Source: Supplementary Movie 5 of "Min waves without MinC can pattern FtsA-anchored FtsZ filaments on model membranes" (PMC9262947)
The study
The authors make E. coli division proteins in a cell-free expression system (PURE) and combine the Min proteins with FtsZ and its membrane anchor FtsA, on flat lipid bilayers and in droplets, to test how the two systems affect each other with and without MinC.

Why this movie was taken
It belongs to the closed-compartment experiments. There are no cells: FtsA, MinD and MinE were expressed from one DNA template in a test tube, then enclosed in water-in-oil droplets bounded by a lipid monolayer, with ATP, GTP, purified FtsZ-A647 (magenta) and either eGFP-MinC (0.5 µM) or a trace of eGFP-MinD (100 nM) as the Min reporter (green). Confocal time-lapse at 37 °C; one field with several droplets. The opening card reads "MinDEC and FtsA-FtsZ in droplets" (with MinC, green = eGFP-MinC). The caption also covers samples without MinC, so a second clip (green = eGFP-MinD) may follow; check for another card. Scale bar 10 µm. Frame interval not stated.

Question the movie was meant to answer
Where are the Min proteins and FtsZ in each droplet, relative to each other, and does this change over time?

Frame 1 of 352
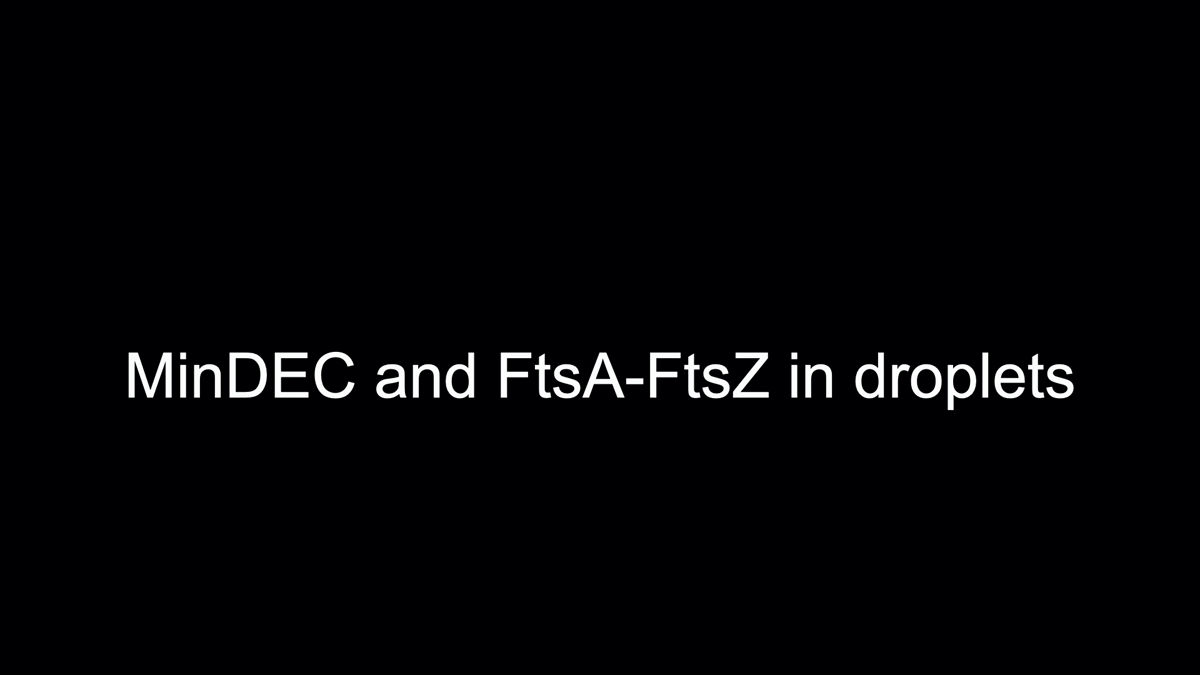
The system is a bare version of the machinery that places the division site in E. coli, rebuilt without cells inside droplets whose lipid monolayer stands in for the inner membrane. MinD binds the membrane when it carries ATP and recruits more MinD. MinE then docks on it, triggers ATP hydrolysis and releases it, so MinD must swap its nucleotide before it can rebind. In other work, this cycle produces travelling waves or pole-to-pole oscillations. MinC neither drives the cycle nor binds lipid strongly by itself; it rides on MinD and destabilises FtsZ polymers. FtsZ assembles into GTP-bound, treadmilling filaments, and FtsA ties them to the membrane through its amphipathic helix. In the cell, MinC therefore spends most time near the poles, leaving midcell free for the Z ring.

The droplets test whether Min patterns can position FtsA-anchored FtsZ on a closed surface. If MinC is effective here, FtsZ should be depleted wherever MinD–MinC is dense and return as it leaves. Because MinD and FtsA share the same limited membrane, competition for binding could also contribute, which a sample without MinC would help separate.

This frame is only the title card, announcing the sample with MinC, so no droplet or protein is visible yet and the starting state remains unknown.

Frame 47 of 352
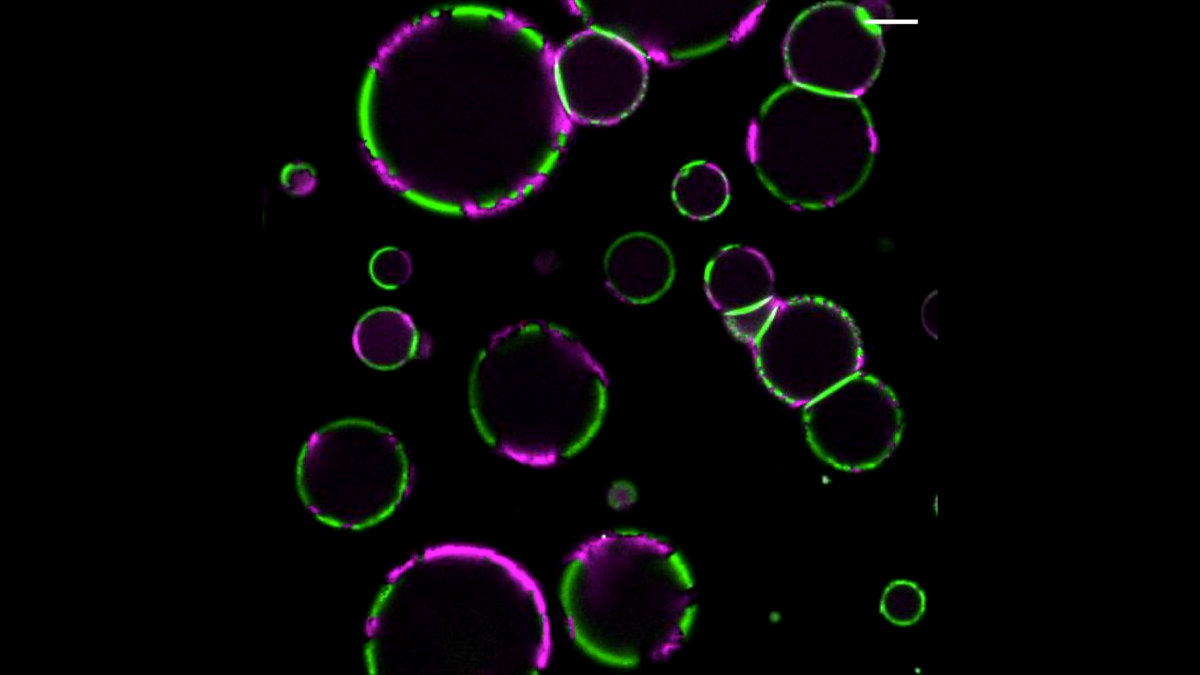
The Min system and FtsA–FtsZ have already divided the droplet membrane between them when the droplets first appear. eGFP-MinC, reporting where MinD is bound, fills arcs of the monolayer, and FtsZ fills most of the gaps, with little overlap in the larger droplets. Most lumens are dim, so much of both proteins is at the membrane, which implies that the expressed MinD and FtsA are working as recruiters.

MinD–MinC probably breaks up FtsZ filaments where it is dense, while filaments persist where it is sparse. A crowded FtsA–FtsZ layer could also keep MinD off, and this sample cannot separate the two. Large droplets carry several alternating domains, some many micrometres long; a few small ones are split into a Min side and an FtsZ side, while others show fine speckling. Strong MinC at droplet contacts may partly reflect two monolayers lying together.

One time point cannot tell whether these domains travel, oscillate or stand still.

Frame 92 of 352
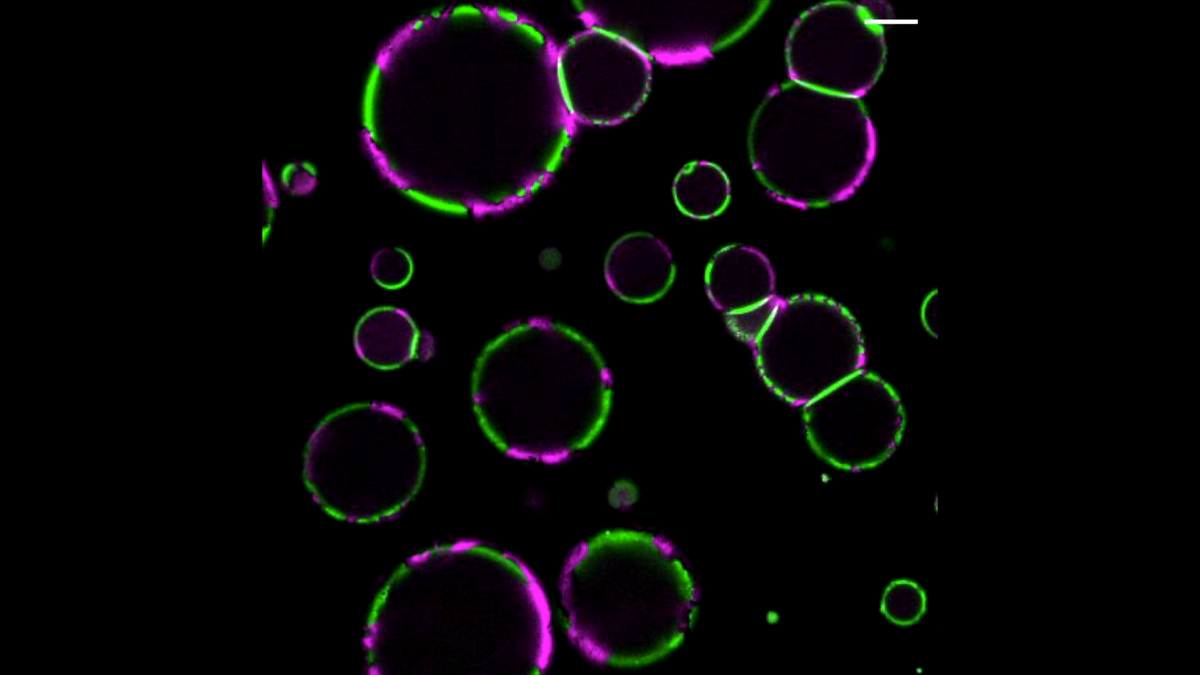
The Min system is active, and FtsZ is rearranging in step with it. In the small two-sided droplet left of centre, about 7.5 µm across, the MinC arc travels clockwise and the FtsZ arc goes with it, from the right side through the bottom to the left flank. It passes through every position between, so this is a circulating wave rather than switching between two poles. Membrane that MinC has just left stays briefly bare before FtsZ thickens, and returning MinC overlaps FtsZ before it fades. MinE probably frees the membrane first and FtsZ reassembles on FtsA more slowly; an FtsZ layer is therefore no firm barrier to MinD–MinC.

In the central droplet, MinC leaves the left flank, FtsZ takes its place, and MinC then spreads back up that flank and over much of the top. In its lower-right neighbour, MinC replaces FtsZ at the top while FtsZ later takes the left side. In the small droplet beside the chain, FtsZ spreads from the lower left towards the top before MinC reappears behind its front.

The largest complete droplet and the speckled, touching droplets keep nearly the same pattern, perhaps because their MinD:MinE balance differs.

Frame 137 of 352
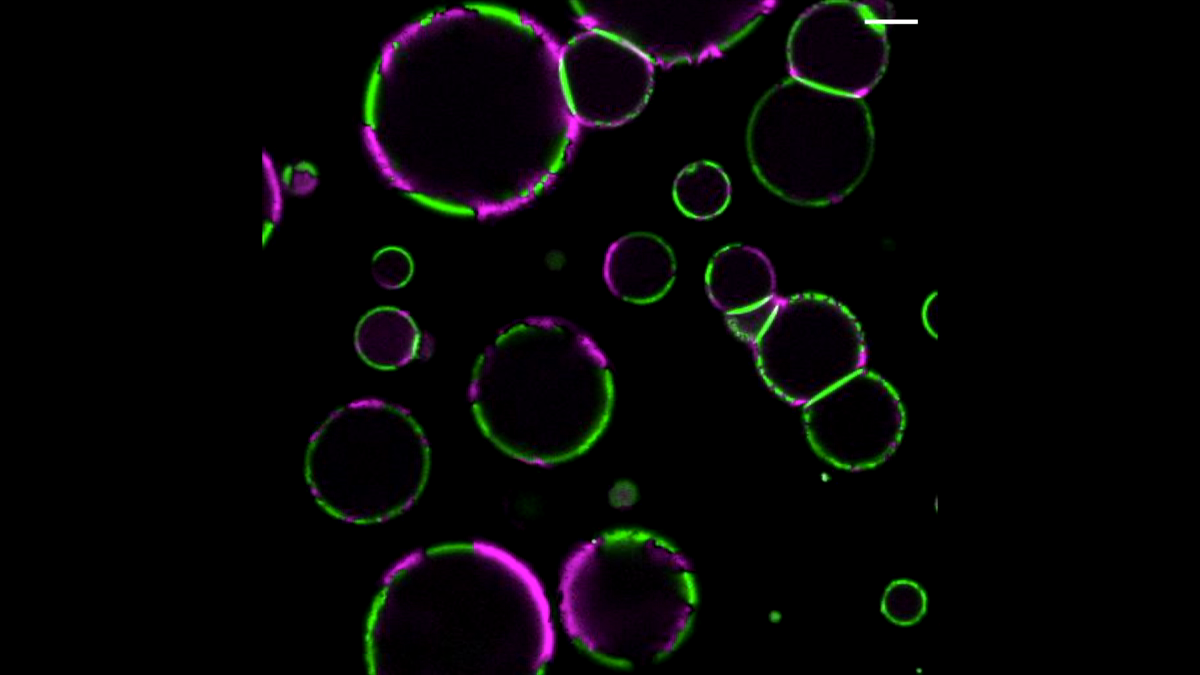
The Min cycle keeps turning over the membrane, and FtsZ follows it as a moving complement, but the mode differs between droplets. The small two-sided droplet keeps circulating clockwise. In the small droplet beside the chain, FtsZ instead doubles back: having spread from the left over the top to the upper right, its arc now slides from the upper right over the top to the left flank, with MinC closing in behind. A MinC arc along the bottom persists throughout, so this droplet shows back-and-forth movement beside an anchored domain rather than a steady wave. In the tiny two-sided droplet at the far left, about 5 µm across, a gap swings to and fro within the MinC side while the FtsZ side hardly moves; Min can therefore oscillate without carrying FtsZ.

In the central droplet, MinC first closes over the top and removes the last FtsZ there, then opens again, and FtsZ regrows at the top and upper flanks as its bottom patch shrinks. FtsZ therefore fills membrane that MinD–MinC has vacated, probably by fresh assembly on FtsA.

The droplet under the upper-right contact loses its long FtsZ arc to a thin, even MinC layer. Its lumen dims too, so that FtsZ has probably moved to membrane outside this optical section. The largest complete droplet's domains still hardly move.

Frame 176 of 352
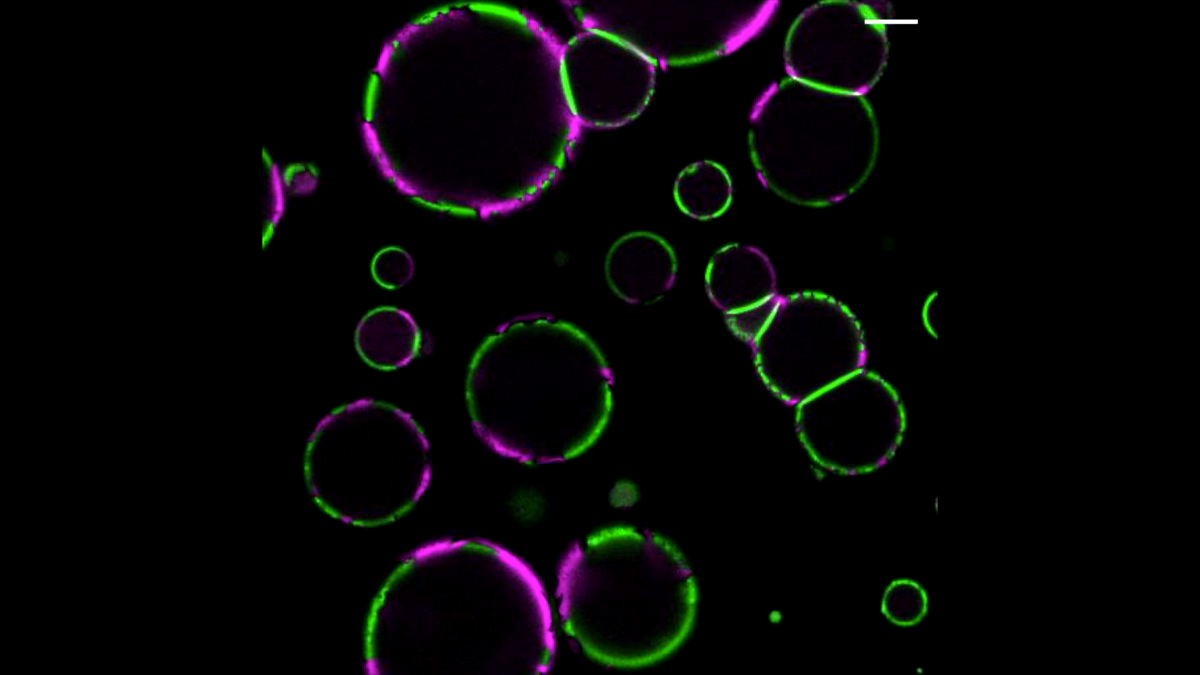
The Min system keeps moving FtsZ around the membrane, and each droplet does so in its own way. The small two-sided droplet circulates clockwise still, carrying FtsZ from the lower left over the top to the right side; it has now completed about two circuits, roughly 62 frames each. In the small droplet beside the chain, FtsZ moves the opposite way, from the left flank towards the bottom, as MinC closes in behind. A second faint FtsZ patch grows at the lower right, so the long-lived bottom MinC arc is eaten away from both ends. Because this droplet's FtsZ had earlier spread the other way, direction is not fixed even within one compartment. This argues against steady bulk flow.

In the central droplet, MinC takes the top, then the left flank, while FtsZ grows at the lower left. In its lower-right neighbour, MinC sweeps from the right through the bottom, displacing FtsZ there. Advancing MinD–MinC probably disassembles filaments, and released FtsZ rebuilds on vacated membrane.

FtsZ also reappears on the upper left of the droplet under the upper-right contact, so its earlier loss was reversible. The largest complete droplet remains nearly fixed yet sharply divided, showing that exclusion can persist without travelling waves. In the speckled chain, also fixed, exclusion is weaker.

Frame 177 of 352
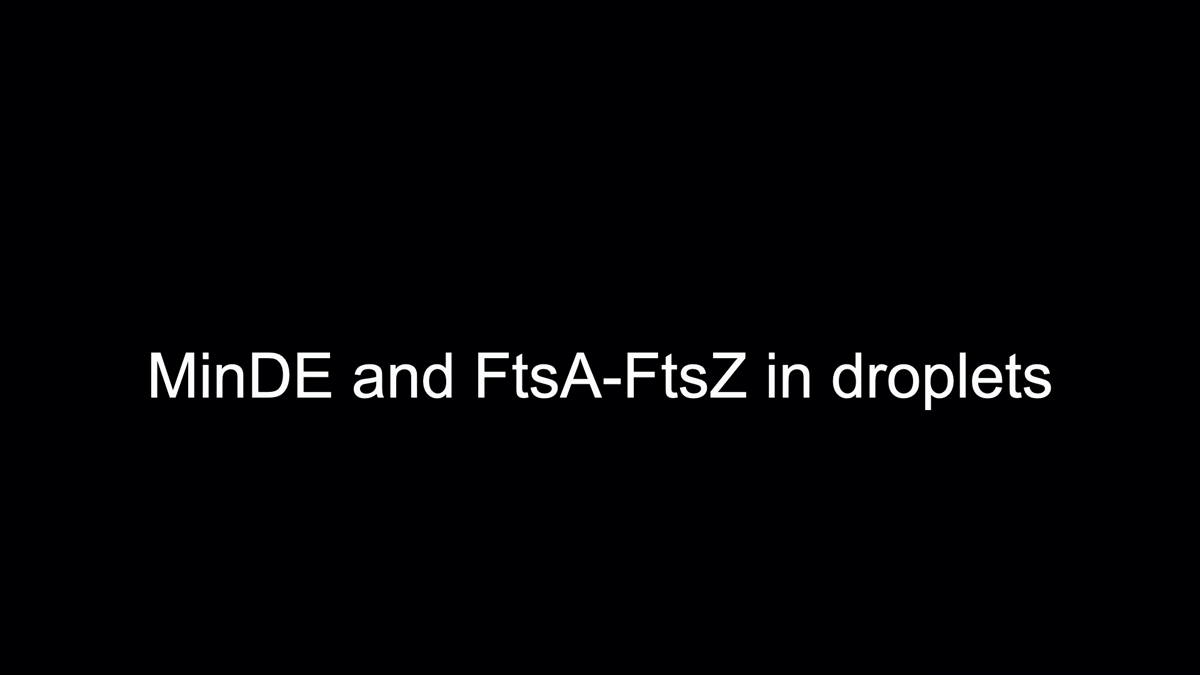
The system changes here to its MinC-free version: the title card announces MinDE with FtsA–FtsZ, so the green reporter should now be the eGFP-MinD trace. No droplet is visible yet, and the card is not a continuation of the earlier waves.

Without MinC, MinD and MinE still have everything needed for the ATP-driven cycle of membrane binding and release, but the dedicated FtsZ antagonist is gone. If FtsZ exclusion depended wholly on MinC, FtsZ should now persist where MinD is dense. If the two still alternate, MinDE must be acting on the FtsA–FtsZ layer itself, perhaps by crowding it off or pushing it along the membrane; in other work, MinDE waves displace unrelated membrane-bound proteins. Weaker or slower exclusion would suggest both contribute.

Because eGFP-MinD reports MinD directly and these should be different droplets, pattern and timing are safer to compare than brightness.

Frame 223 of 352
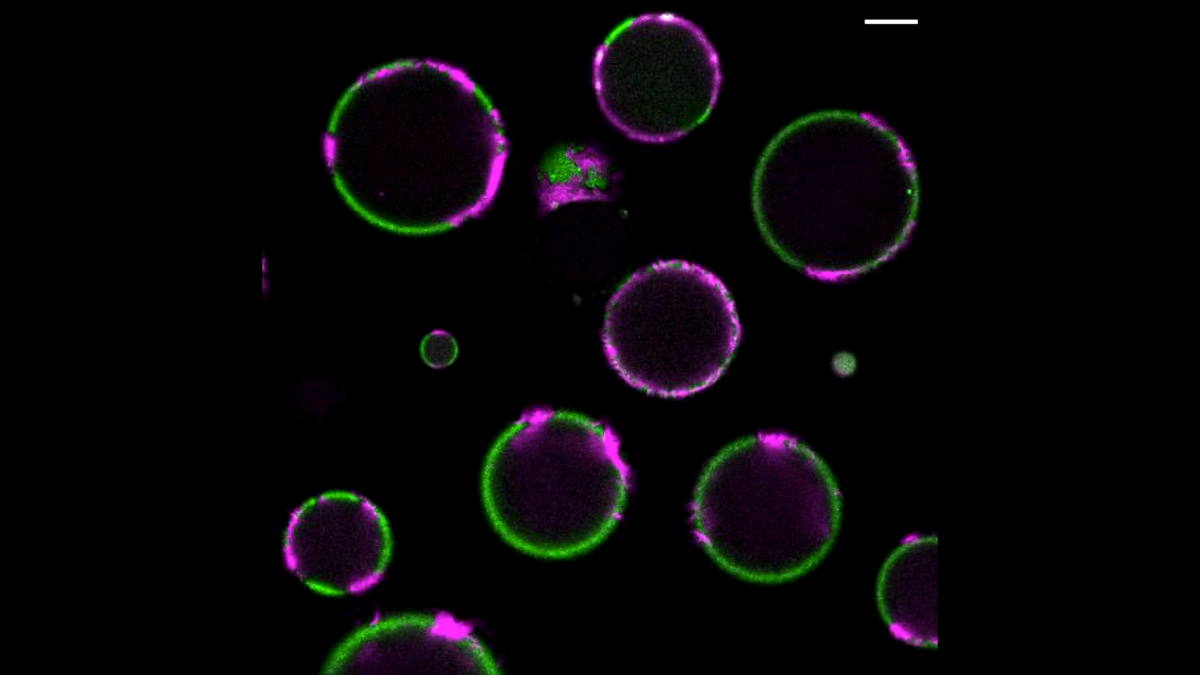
MinD and FtsZ still divide the membrane between them without MinC, so MinC is not needed to keep them apart. The eGFP-MinD trace fills long arcs of most large droplets, with FtsZ confined to the gaps. In the droplet cut near its surface, above the centre, MinD forms islands within an FtsZ layer, showing that segregation extends across the membrane.

FtsA-anchored FtsZ probably loses membrane to dense MinD through crowding or competition, or is pushed aside by MinDE turnover. That weakens the earlier view that MinC-driven disassembly was the main cause of exclusion, though MinC may still sharpen or speed it.

FtsZ often sits in thick, ragged patches, perhaps bundled filaments gathered into the remaining space. The balance varies: FtsZ dominates the top droplet, while the central one mixes both finely, perhaps because compartments differ in protein content. This first view cannot show whether the domains move.

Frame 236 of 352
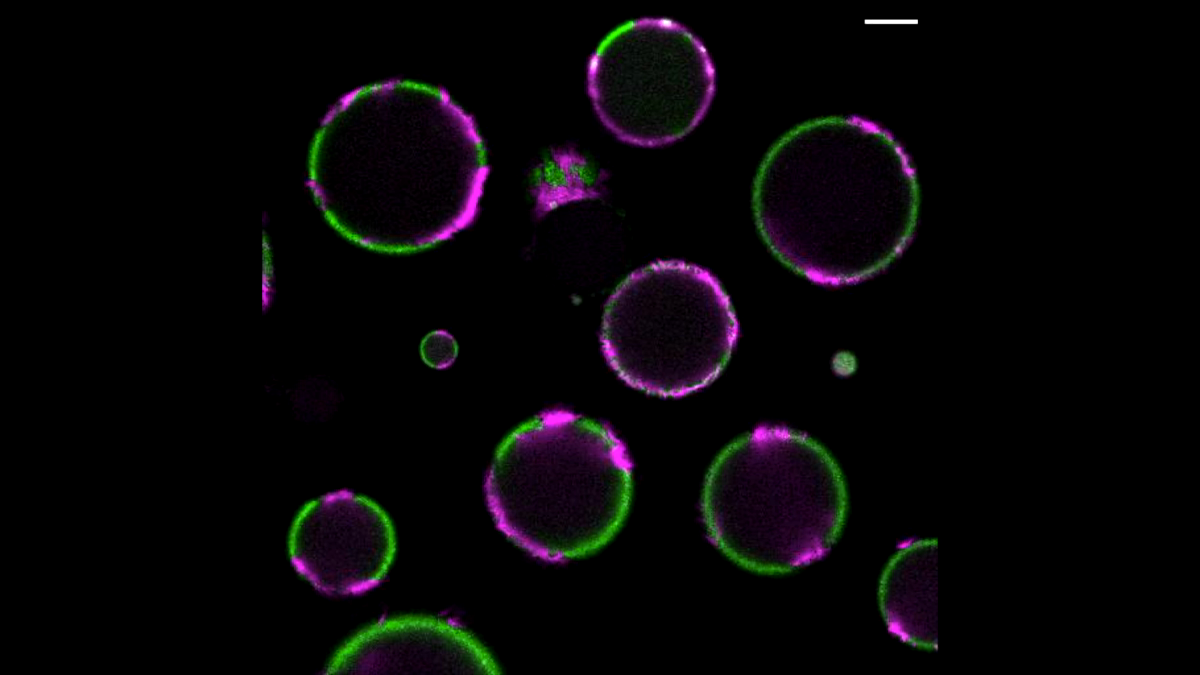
MinDE keeps rearranging FtsZ without MinC, so MinC is needed neither for segregation nor for its movement. In the droplet below the centre, MinD first fades from the left and lower-left flank while staying dense on the lower right. FtsZ then appears on the vacated flank, faintly at first and later as a long arc. This order suggests that MinE releases MinD and FtsA–FtsZ fills the freed membrane, rather than FtsZ pushing MinD off. The lower-right droplet likewise gains a thick FtsZ patch on its lower right, where MinD had been continuous.

The reverse also occurs: MinD replaces much of the FtsZ cluster atop the droplet cut off at the bottom edge. The cluster thins in place while a small tuft beside it stays put, so even thick patches can be cleared. The lower-left droplet changes from several short domains to two long MinD arcs facing FtsZ at top and bottom, and the tiny droplet gains an FtsZ arc at its bottom, opposite the one on top.

Droplet drift may contribute to pattern shifts in the large upper-left droplet, where a thick FtsZ arc persists. The finely mixed central droplet and the upper-right one barely change.

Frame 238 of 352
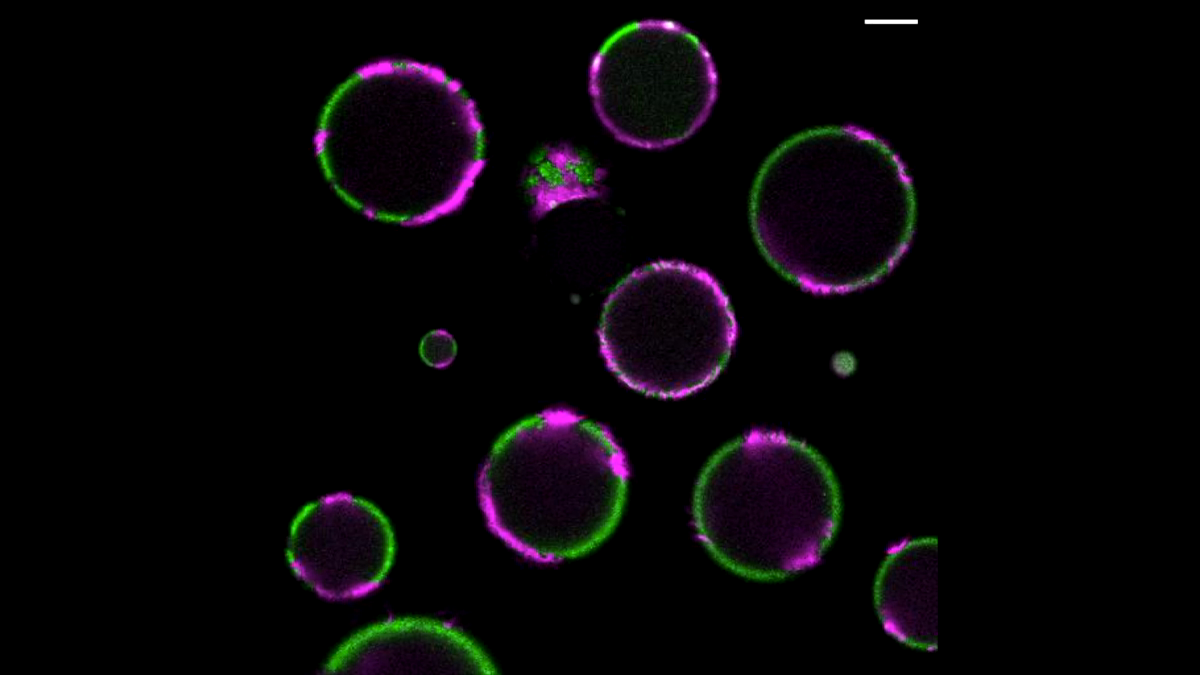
The MinDE and FtsA–FtsZ domains hold their places over this short step, a single time point, so net movement of domains is slow on this scale; molecules may still exchange faster within them. In the droplet below the centre, FtsZ keeps the left and lower-left flank it had just taken over, MinD stays dense on the lower right, and most other droplets keep their arcs.

The large upper-left droplet seems to be the exception: FtsZ now covers most of its top, where MinD had a clear arc, and the left-flank domains are spaced differently. That droplet also shifted by almost 5 µm, more than twice as far as any other, and its radius in section fell by about 1 µm, so the optical section probably cuts a different latitude, perhaps with some rotation. This is not good evidence that FtsZ displaced MinD there. It does suggest that the two proteins exclude each other at more than one level of the same droplet, as the MinD islands within FtsZ on the neighbouring surface-cut droplet also indicate. The thick lower-right FtsZ arc remains, consistent with a stable, perhaps bundled, patch.

